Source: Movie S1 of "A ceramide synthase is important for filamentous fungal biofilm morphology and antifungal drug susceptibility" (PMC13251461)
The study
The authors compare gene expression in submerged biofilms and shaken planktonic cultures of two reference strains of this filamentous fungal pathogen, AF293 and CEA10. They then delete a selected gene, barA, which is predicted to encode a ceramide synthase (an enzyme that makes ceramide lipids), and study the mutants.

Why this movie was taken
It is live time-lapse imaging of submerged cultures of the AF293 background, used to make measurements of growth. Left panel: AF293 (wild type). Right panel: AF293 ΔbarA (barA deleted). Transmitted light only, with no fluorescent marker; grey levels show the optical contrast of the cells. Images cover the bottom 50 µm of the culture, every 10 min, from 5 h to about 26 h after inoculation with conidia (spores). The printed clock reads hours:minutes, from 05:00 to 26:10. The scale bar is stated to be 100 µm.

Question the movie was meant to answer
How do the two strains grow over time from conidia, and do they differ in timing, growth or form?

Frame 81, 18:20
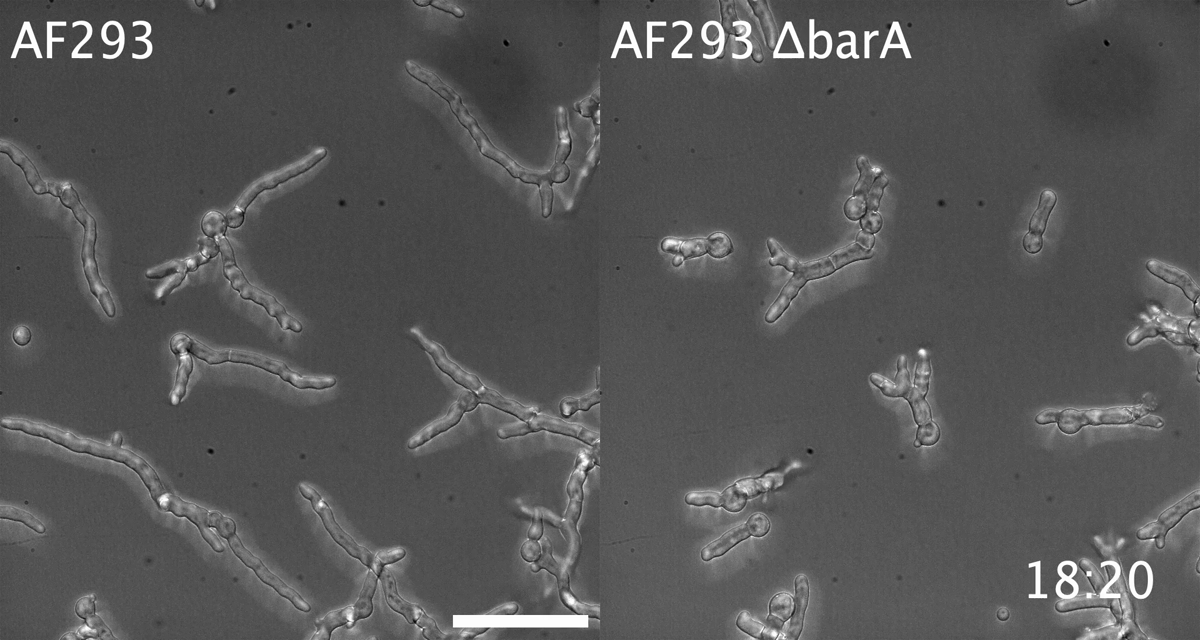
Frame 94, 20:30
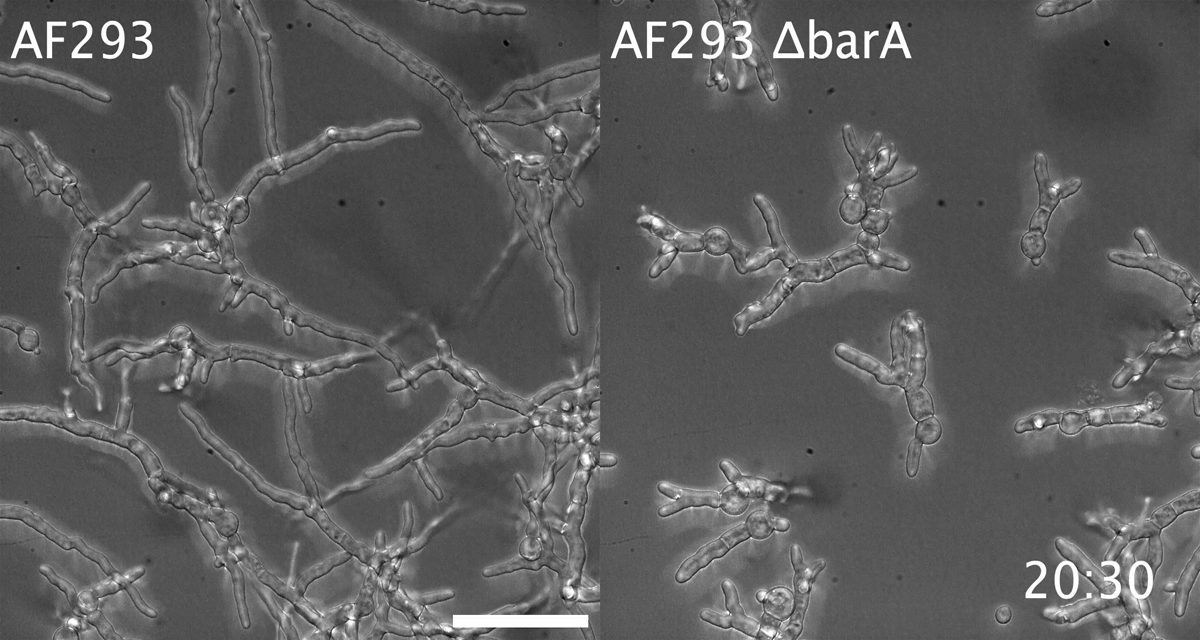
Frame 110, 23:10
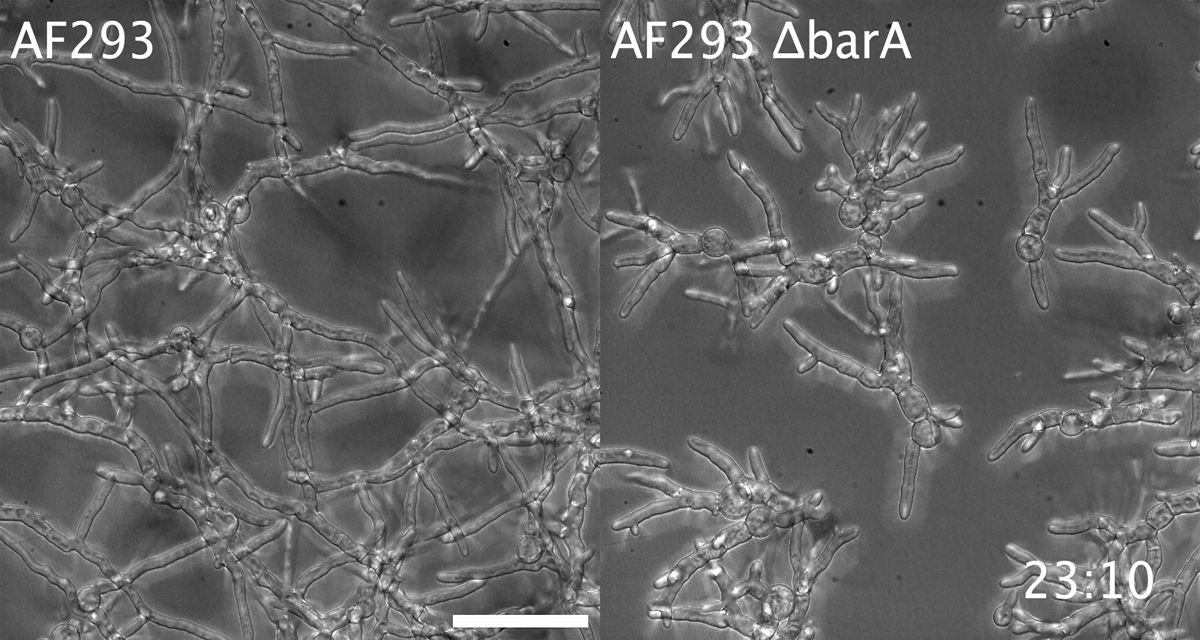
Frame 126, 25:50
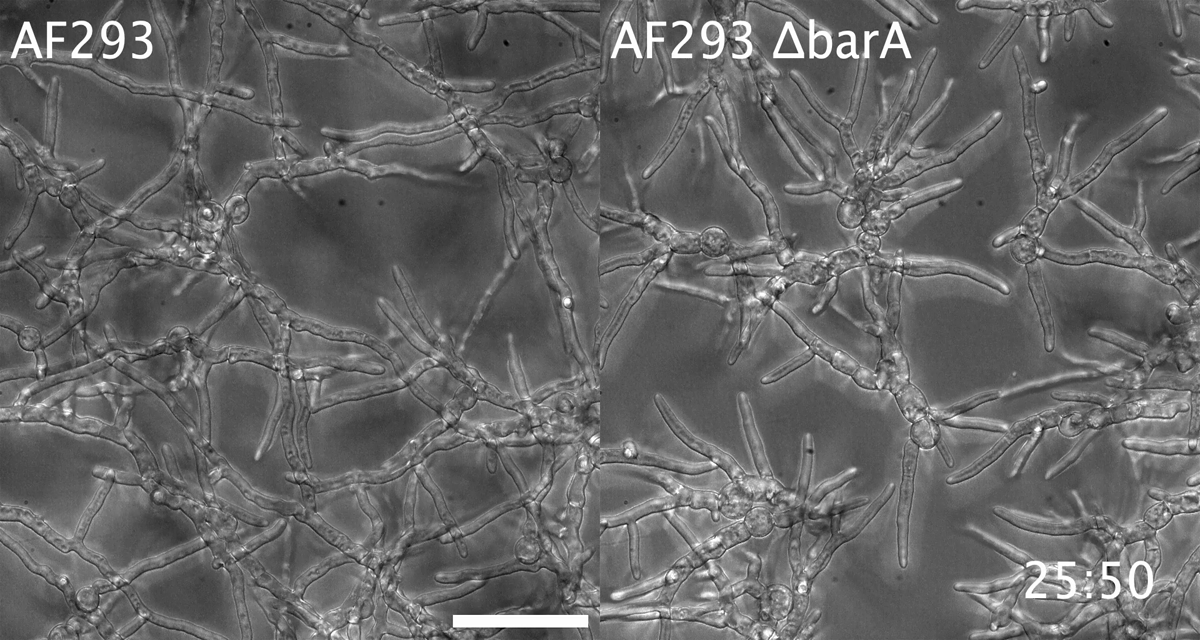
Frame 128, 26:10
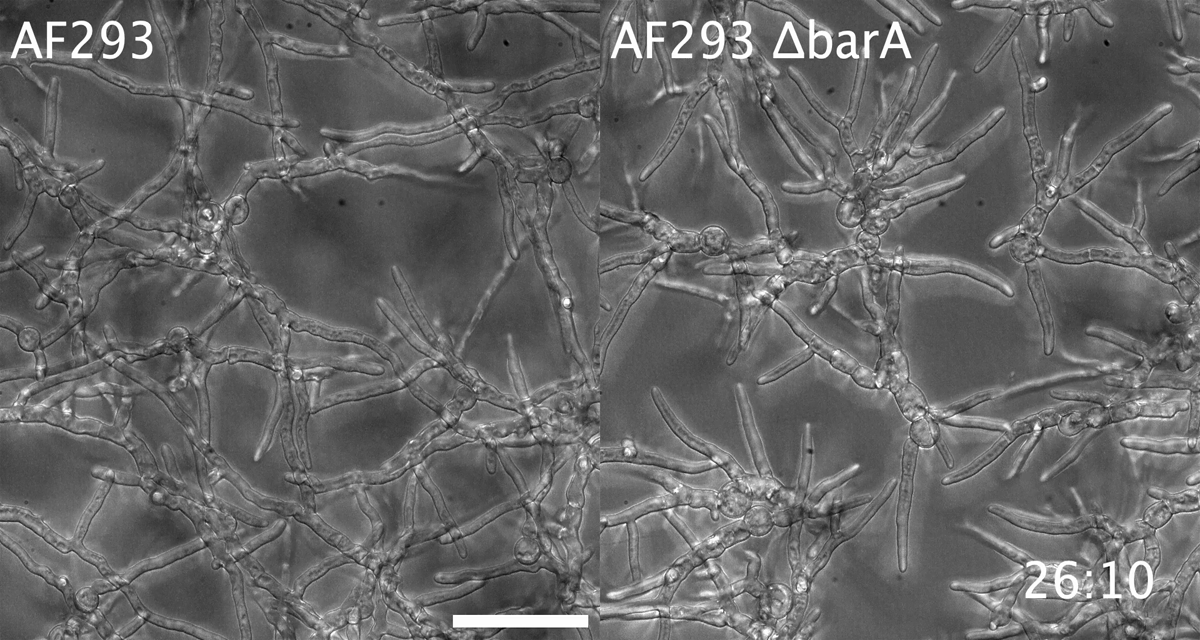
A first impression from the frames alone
Wild-type tips stall together at the base with open space still in front of them. Seen: the central gap keeps nearly the same outline from about 23:10 to 26:10, and sharply focused tips at its edge barely advance, although nothing visible blocks them. In the same period ΔbarA tips visibly lengthen. Known: A. fumigatus biofilms develop low-oxygen zones and reduce respiration-gene expression as they mature. Inference: a shared diffusible limit (oxygen, nutrient, pH or a self-inhibitor) acts on basal tips, or growth is reallocated to hyphae above the plane. Physical crowding alone does not explain arrest beside open space. Whether ΔbarA escapes because of genotype or because it has less biomass is unresolved.

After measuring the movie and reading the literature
Fungal tips stop together beside open space
At the bottom of one maturing Aspergillus fumigatus biofilm, 15 of 16 followed hyphal tips slowed to almost zero within about two hours of one another (the sixteenth had stopped earlier), some with clear space ahead; mutants still growing in that movie slowed to near zero in the two movies that begin with denser cultures.

What cannot be tested here comes first: nothing in these movies measures oxygen, nutrients or pH, restores them, shows full depth, or matches ΔbarA to wild type for biomass. The stop is seen; its cause is inferred.

Hyphae grow at their tips, so a tip that stays sharp and still has stopped. In the AF293 wild-type field, 15 of 16 followed tips reached their final position within two hours of one another, median 23:40; the other had stopped earlier. Median speed fell from 13 to 0.15 µm/h. On the same clock 0 of 10 ΔbarA tips stopped. I chose tips by eye, and ΔbarA ones where they grew, but the unselected panel measure agrees. Five of 15 stalled wild-type tips had at least 50 µm clear in the plane; four had 15 µm or less. Stop time showed no relation to position or local density, with little power at n = 15.

At panel level the near-zero state appears in 4 of 4 untreated wild-type panels and 2 of 4 ΔbarA panels: those in Movies S3 and S4, which begin with dense cultures at 16 h. Complete escape by ΔbarA is therefore unlikely. A delayed stop is not excluded. In S1 the mutant reached the in-plane structure at which wild type had stopped and still grew at 12 µm/h, which counts against a simple density threshold. S3/S4 also carry SYTOX, laser light and handling near 17:00; one ΔbarA panel slowed only after that time, while other panels were slowing before it.

A shared limit reached at a certain culture stage fits best, about 75%. Oxygen is my leading candidate, about 50%: published gradients at the base, falling respiration transcripts and the proposed hypoxic arrest of A. nidulans founder cells. Rising biomass between 18 and 24 h in the paper's separate cultures argues against whole-culture starvation. Growth may shift upward: out-of-focus change outlasts the basal stop, but it too falls by the end.

The paper's growth plot (Fig. S5) covers roughly the first five hours after germination, so it misses the stop; its Discussion expects stationary-phase-like interior cells. The nearest opened paper is PMC12377116. What is left as new is the timing, tip by tip, in A. fumigatus: an expected event seen directly, of moderate interest. The next test is to restore oxygen and medium separately after the stop, with deep stacks and biomass-matched ΔbarA.

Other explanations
1) Nutrient, pH or self-inhibitor as the shared limit (about 20%). For: a near-simultaneous stop with no detected spatial pattern. Against: biomass rises later in Fig. 3 cultures. Untested. 2) Reallocation to upper hyphae (about 15%). For: out-of-focus change in WT gaps stays 2.0-2.5 until about frame 120, after the basal stop. Against: the same proxy then falls to 1.2, so activity above may slow too; the proxy also records hyphal sway. Not separable from oxygen limitation. 3) Genotype: complete escape of ΔbarA (about 5%). Against: 2 of 2 ΔbarA untreated panels in S3/S4 fall to near zero. For: 0 of 10 tips in S1 and the S2 panel do not stop. A delayed or shifted threshold stays open (about 30%, may coexist with any limit). 4) Crowding (about 7%). Against: 5 of 15 tips have 50 µm or more clear in plane. For: 4 of 15 have 15 µm or less, and unseen out-of-plane hyphae were not counted. 5) Light damage, focus loss, repeated frames or incubation failure (about 3%). Against: ΔbarA on the same clock grows; intracellular texture changes (10-min correlation 0.86-0.87, as in ΔbarA). In S3/S4 handling, SYTOX or laser light could contribute to the stop near 17:00-18:00: S3 ΔbarA was still at 10.7 %/h at 16:30-17:00 and dropped after it, whereas S4 WT and ΔbarA were falling before 17:00 and the S3 WT panel later treated was already at 0.6 at 16:00. 6) Escape out of plane (about 3%): followed tip ends stay sharp; at least one other hypha does leave.

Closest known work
Nearest opened: PMC12377116 (A. nidulans): founder biofilm cells change under self-generated hypoxia and are proposed to enter growth arrest and dormancy. Same idea; other species, no tip speeds in passages read. PMC8389518 (opened; review): oxygen and metabolic gradients at the A. fumigatus base. PMC12724364 (opened): respiration transcripts fall by 24-30 h; bulk. PMC8545126 (opened): horizontal bottom 50 µm, vertical growth above; end-point images. PMC5328622 (Shukla 2017): could not be opened, known only through citations. Left as new: the timing and tip-by-tip course of the basal stop in A. fumigatus, and a near-zero state in 2 of 4 ΔbarA panels. A non-open paper may already show it.

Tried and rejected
Frozen or repeated frames: rejected. Drift: removed. First front detector lost several tips and was replaced by backward tracking, which still fails for WT tip 14 and gives only a late track for ΔbarA tip 5. Two further ΔbarA lines in a check were misplaced and dropped (tips 10 and 11 there); they are not counted. Spatial wave: no trend, low power. Complete genotype escape: contradicted by S3/S4 at panel level. Common in-plane density threshold: came out against, since ΔbarA in S1 reaches 0.51 still growing; S3/S4 densities (about 0.29-0.39 in untreated panels) are on another scale and threshold and cannot be compared. Drug-treated ΔbarA in S4 keeps a gain of 1.4-3.1 %/h, but lysis and movement may cause this, so it is not read as growth.

